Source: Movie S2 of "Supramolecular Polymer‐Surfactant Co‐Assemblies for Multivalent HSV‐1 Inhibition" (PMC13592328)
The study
The authors synthesise sulfonated surfactants with different alkyl chain lengths and headgroups, mix them with benzene-1,3,5-tricarboxamide (BTA) supramolecular polymers in water, and test the surfactants and the mixtures on cultured cells and on herpes simplex virus 1.

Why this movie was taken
It is part of the cell viability tests, in which cells given surfactant alone are compared with cells given surfactant plus BTA. Here Vero E6 cells (a monkey kidney line) are given the pure surfactant C18-4S (C18 alkyl chain, four-arm dendritic sulfonated headgroup) at 2 mM, without BTA. No virus is mentioned for this experiment. Single panel, greyscale transmitted-light view, with no fluorescent marker. The paper states live imaging over 24 h; the 96 frames would then be about 15 min apart (inferred; no clock is printed). The white scale bar has no printed value; the related figure gives 200 µm for its bars, but whether that applies to this movie is unsure.

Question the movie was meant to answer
Does the shape and state of Vero E6 cells change during exposure to 2 mM C18-4S alone, and if so, how and when?

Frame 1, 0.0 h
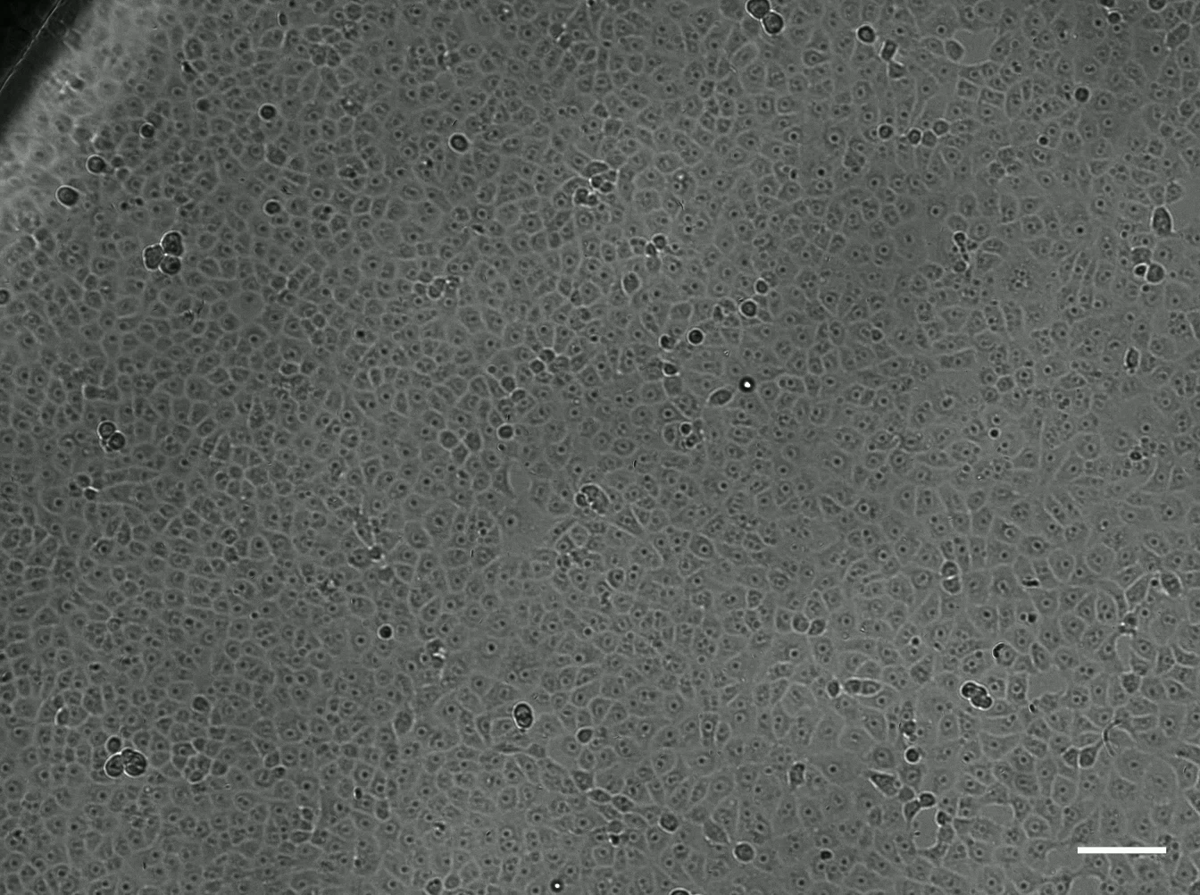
Vero E6 cells, an epithelial line from monkey kidney, grow as a flat sheet anchored to the dish by integrin adhesions and to one another by cell-cell junctions. Their plasma membranes hold ion gradients that pumps maintain at the cost of ATP, so membrane damage should soon show as swelling, rounding, loss of contrast or detachment. C18-4S puts that barrier under test. Its C18 chain could insert into the lipid bilayer, while its bulky, charged sulfonated head should stay in the water and probably resists crossing. Surfactants of this kind can loosen or dissolve membranes, and without BTA no supramolecular polymer is present to hold the amphiphile back.

The sheet is almost confluent at the start: most cells are polygonal and spread, meet along continuous borders, and show a nucleus with one or more dark spots, probably nucleoli. A few cell-free gaps remain, mainly where the cells are larger and less crowded. Scattered round, high-contrast cells, single or in small clusters, could be dividing, dying or loosely attached; shape alone cannot tell. The sheet is therefore structurally intact, but without a membrane-integrity dye the frame cannot exclude early permeabilisation, since the delay between dosing and imaging is unknown.

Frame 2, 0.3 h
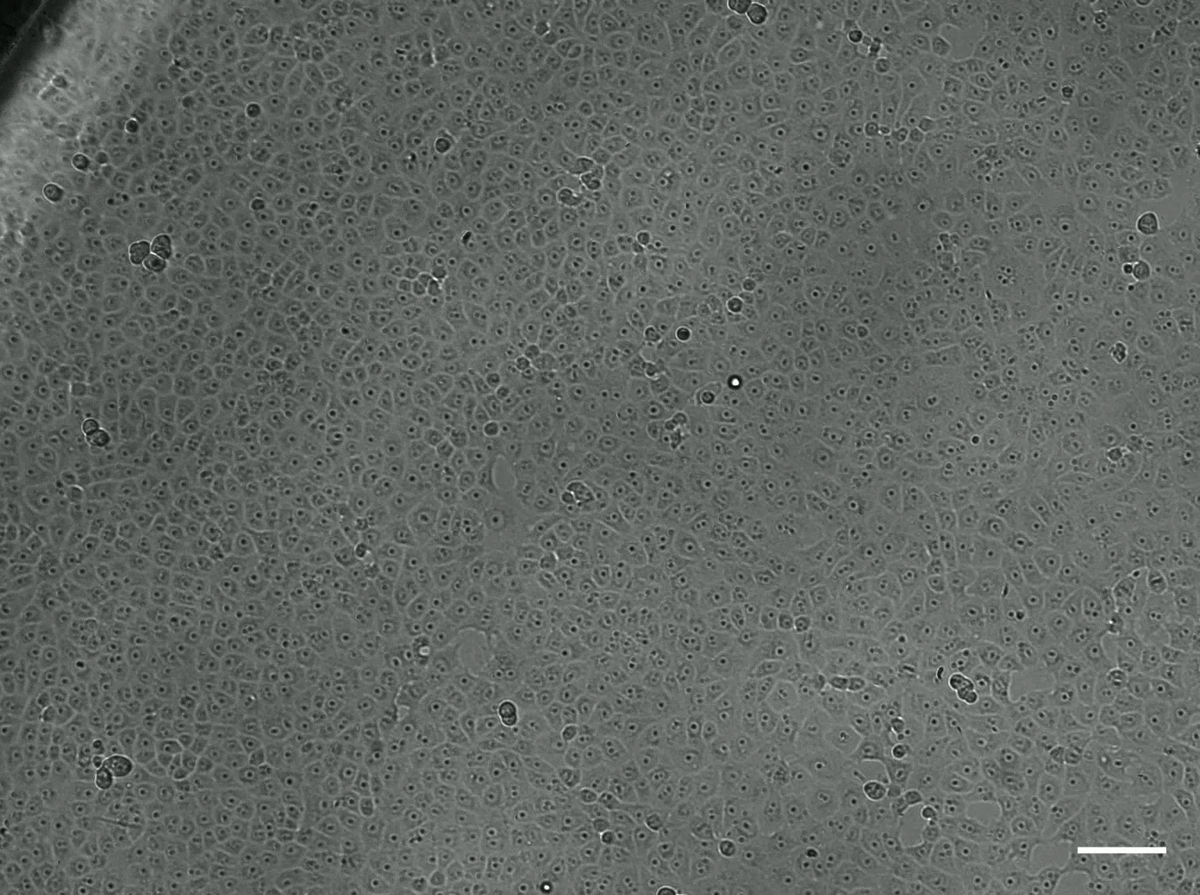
The Vero E6 sheet holds together through the first imaging interval: most cells stay spread, keep their borders with neighbours and show no general rounding or retraction. If C18-4S is entering their membranes, it has not yet dissolved them or collapsed the adhesions and cortical actin that keep cells flat. Slower lipid exchange, or leakage small enough for pumps to offset, would look the same.

The local changes are small. A smooth, apparently cell-free opening now shows in the lower central part of the sheet where none was evident before, perhaps because a cell retracted or detached. One angular cell beside an existing gap has become rounder, while a few isolated round cells have gone, probably loosely attached ones that drifted off. The triplet of round cells persists with little change. Nuclei and their dark spots look crisper across the sheet, but a focus change could explain this, so it is not evidence of nuclear condensation or membrane damage.

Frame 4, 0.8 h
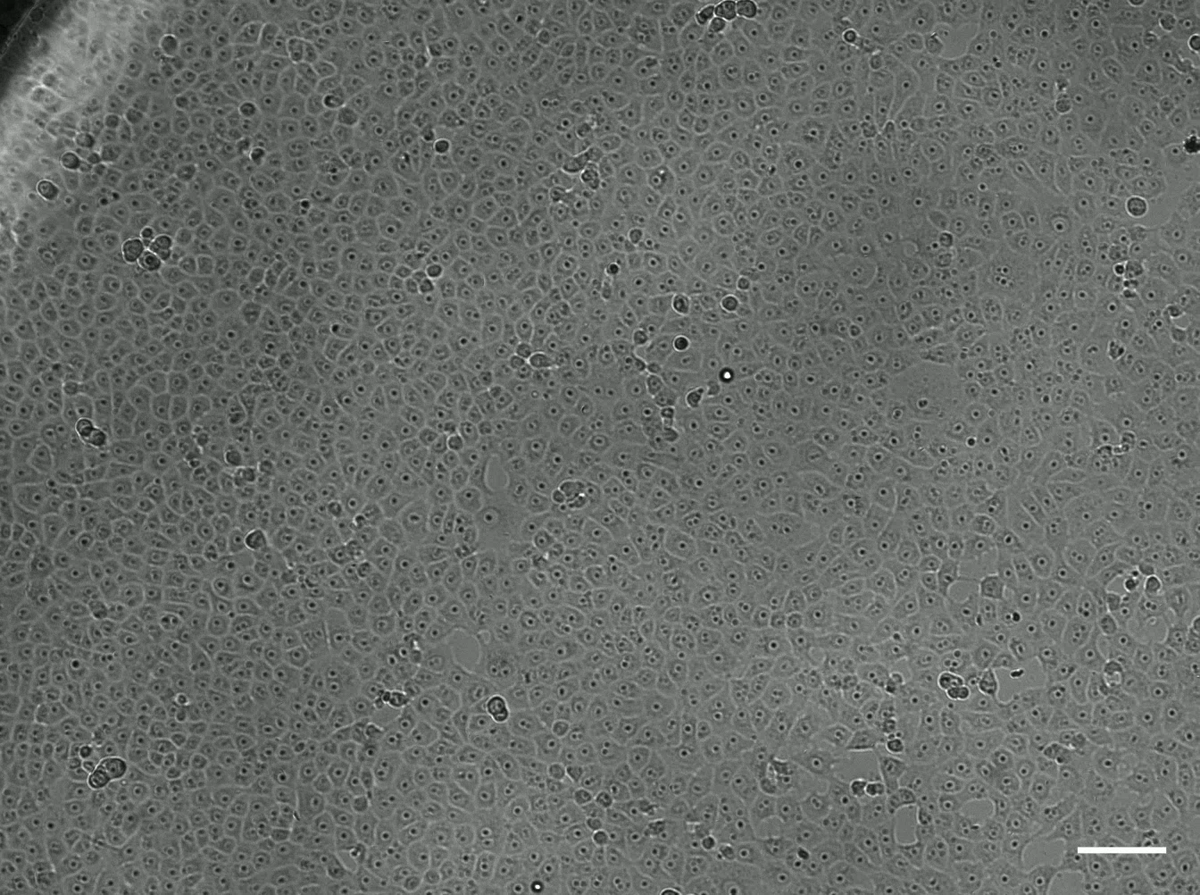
A small minority of Vero E6 cells is losing its spread shape while the sheet holds: most cells stay flat, with nuclei and continuous borders intact, so there is still no sign of wholesale membrane solubilisation. The losses are scattered. In the crowded region, several cells have become compact and refractile, a small round cell now sits against the persistent triplet, and a few short chains of cells look more contracted. In the sparser region, cell-free gaps open or change shape between large cells, one beside a dark, angular cell that has apparently pulled back.

Rounding and gap opening both fit actomyosin tension winning locally over weakened integrin or junctional attachments. C18-4S could promote this by perturbing membranes, most readily in cells already poorly attached. Mitotic rounding, extrusion from crowded areas and ordinary remodelling of the sheet remain alternatives; without an untreated comparison, these few changes cannot be assigned to the surfactant.

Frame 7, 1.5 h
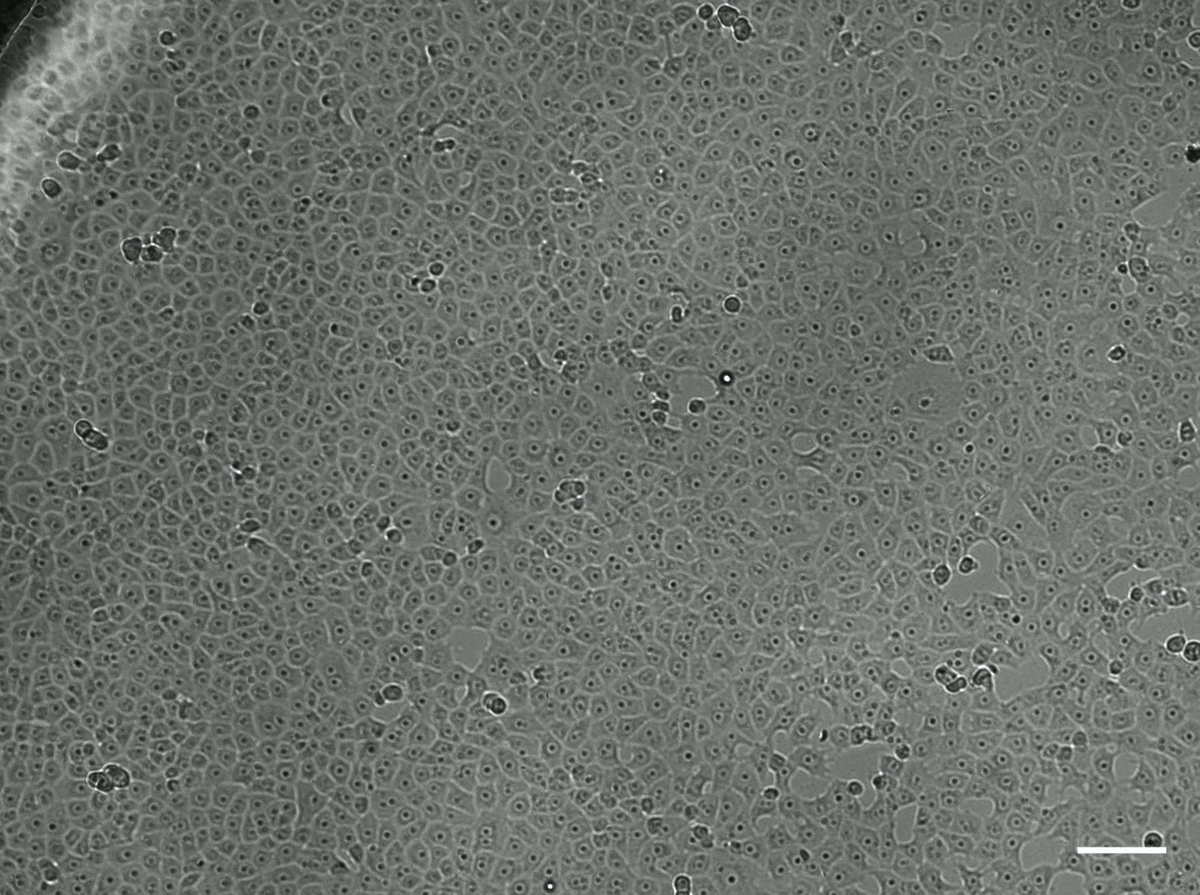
The Vero E6 sheet is now losing cohesion locally: cell-free gaps widen and new ones open, mostly between 1.0 and 1.3 h, chiefly among the large, less crowded cells. Their smooth, often concave margins suggest cells pulled back under actomyosin tension as integrin or junctional attachments yielded. Near the centre, one elongated cell shortens and rounds while the space beside it opens, directly linking retraction to gap formation. Gaps in epithelial sheets often close by crawling or purse-string contraction, yet here widening outpaces any repair, which strengthens the case for weakened adhesion over ordinary remodelling.

The crowded region stays nearly continuous with nuclei visible, so bulk membrane solubilisation remains unlikely. C18-4S could be disturbing membranes sublethally, but without a control that is a guess. Not every round cell is failing: one in the upper crowded region becomes two-lobed beside a new gap, possibly completing division, though fragmentation is not excluded.

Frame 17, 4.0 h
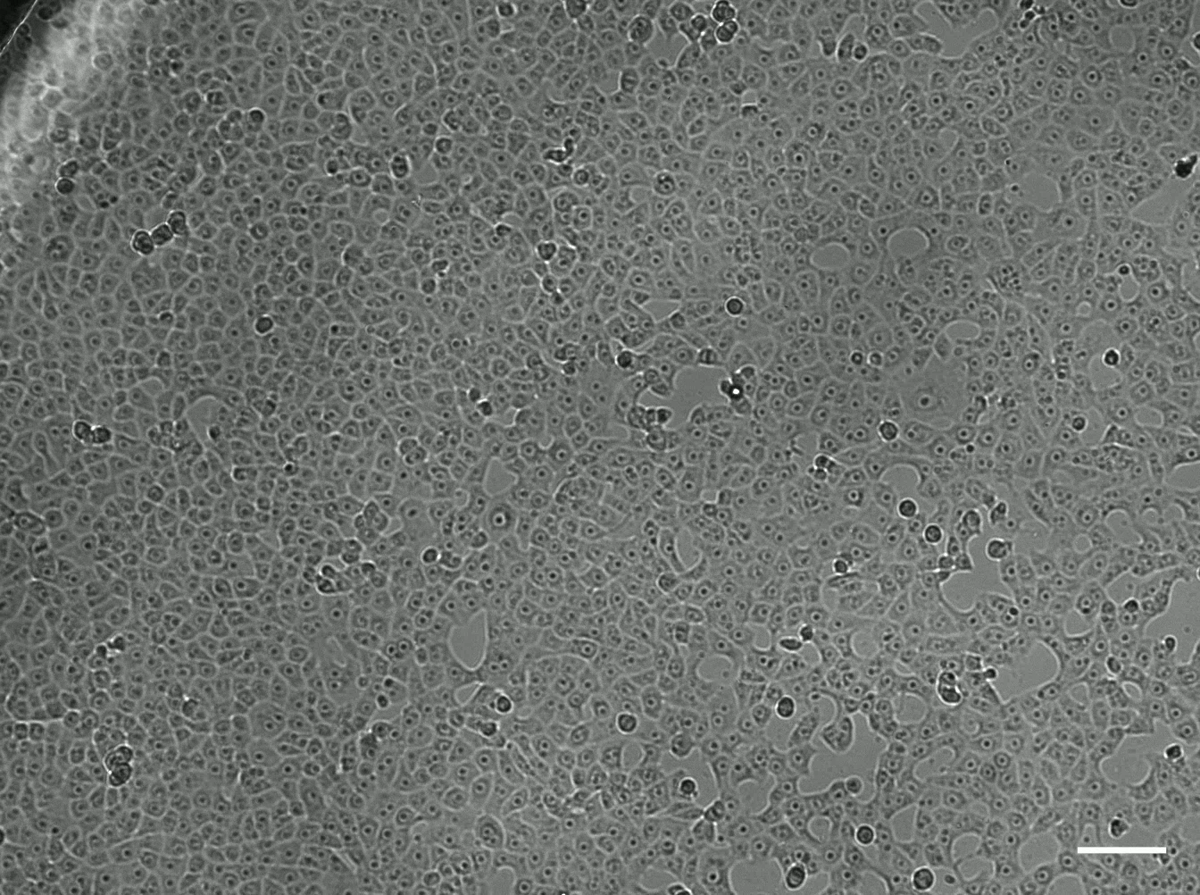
The Vero E6 sheet keeps loosening through many scattered holes while its cells remain largely intact. New oval gaps appear among the large, spread cells from about 2 h, the central gap enlarges, and by about 3.3 h a crescent-shaped opening reaches the crowded region. Smooth, rounded margins suggest contractile actin tension around each hole, pulling on neighbours that still hold their outer attachments. One rounded cell on the rim of the central gap flattens again between 2.0 and 2.8 h, so some cells can still re-spread, yet the gap itself does not close. Most cells retain visible nuclei and borders, which argues against rapid bilayer solubilisation.

More smooth, round cells stand out, but some are mitotic: one beside a central-right gap is round from 2.0 to 3.3 h, splits into two unequal lobes at 3.5 h and is a compact pair by 4.0 h, so it probably divided. Another nearby shows a dark bar across its middle, like a metaphase plate, from about 2.5 h. Round-cell counts alone would therefore overstate toxicity. Slow weakening of adhesion by C18-4S remains plausible, but untested without a control.

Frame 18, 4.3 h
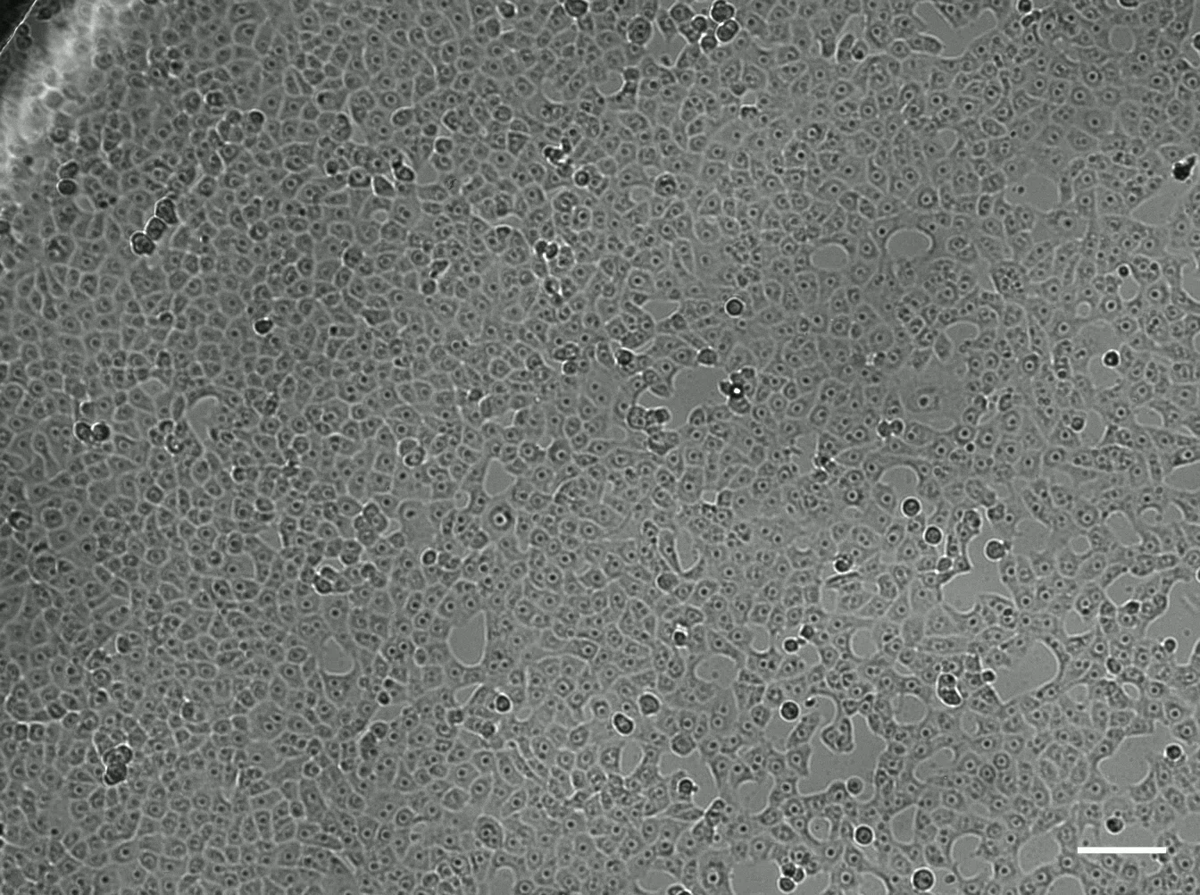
The Vero E6 sheet continues its slow loosening, which now reaches further into the crowded side. There, a slit between cells in the lower part widens into a clear oval hole, and the crescent-shaped opening higher up becomes larger and more sharply bounded. Such fast opening along smooth margins fits tension releasing once local contacts yield. Most neighbours keep their nuclei and borders, so the bulk of the sheet still shows no sign of lysis.

Near the upper crowded edge, a few cells become more compact and refractile beside an already rounded one, probably from local loss of spreading. The persistent row of three swings round yet stays joined, suggesting that these cells hold to one another but only loosely to what lies beneath.

Right of centre, the round cell that had shown a metaphase-like bar since about 2.5 h divides into two adjoining daughters of similar size. Some cells thus still segregate chromosomes and pinch in two after four hours with C18-4S, so toxicity is not uniformly acute, although at least an hour with a plate visible may mean that mitosis is slow.

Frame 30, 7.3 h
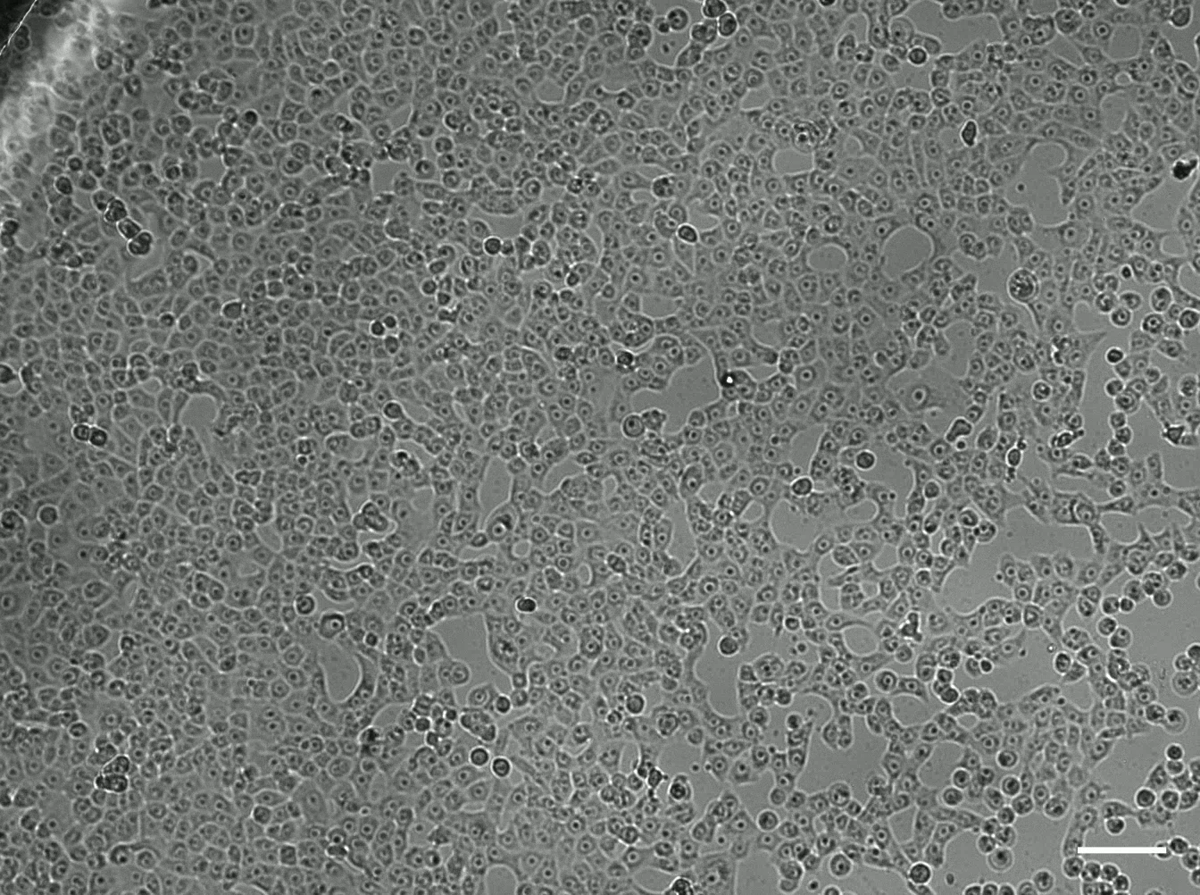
The Vero E6 sheet passes from scattered holes to regional failure, as many cells on the sparse side give up their spread shape. Division comes first: right of centre, three smooth round cells elongate or split into daughter pairs between about 4.5 and 5.1 h, so some cells still complete mitosis five hours in. Rounded cells then gather along the outer margin of the sparse side from about 5.8 h and spread inward, fastest between 6.3 and 7.3 h. Cell bridges between holes thin or break, so openings merge and leave strands and beaded rows of round cells.

This later rounding of so many neighbours, without matching pairs of daughters, is far more than mitosis would explain; failing integrin adhesion and actin support probably dominate now. One large, spread cell rounds by 6.3 h into a granule-filled sphere, then hangs from a trailing fibre, as if its last attachment resisted retraction. Many rounded cells keep sharp outlines and internal structure, which favours detachment over immediate lysis, though leaky membranes remain possible.

The crowded side stays largely continuous but has more compact cells and new gaps. Two oval holes between the regions barely change, so failure depends on local conditions.

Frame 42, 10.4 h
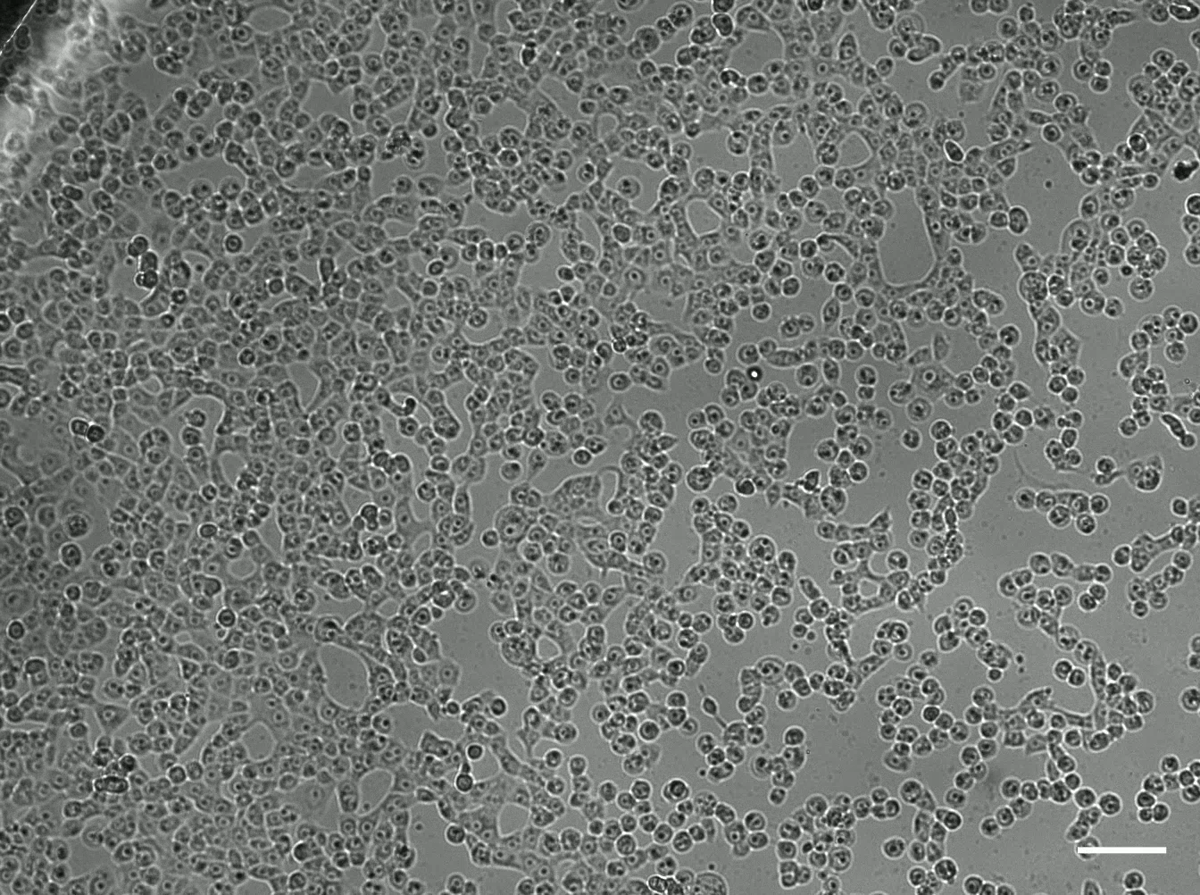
The Vero E6 sheet now collapses almost field-wide, as the rounding front sweeps from the sparse side through the middle and into the crowded side. On the sparse side, most remaining spread cells round up between 7.8 and 9.3 h, and little spread area is left to lose afterwards. The crowded region fragments later, mainly after 9.3 h, as compact cells multiply and gaps open between them, though flat patches survive. One of the oval holes that had barely changed stretches by 9.9 h as its surroundings contract.

The rounded cells mostly stay put, in chains and clusters, with a few thin threads like retraction fibres. Substrate adhesion and spreading therefore seem to fail before cell-cell contacts, which argues against simple calcium loss disabling cadherins. Sharp outlines and dark internal structure persist, so mass lysis into ghosts is not evident, although dying or leaky cells could look the same. Crowding probably delays failure through mutual mechanical support or less exposed membrane; without a control, C18-4S remains only the likely cause.

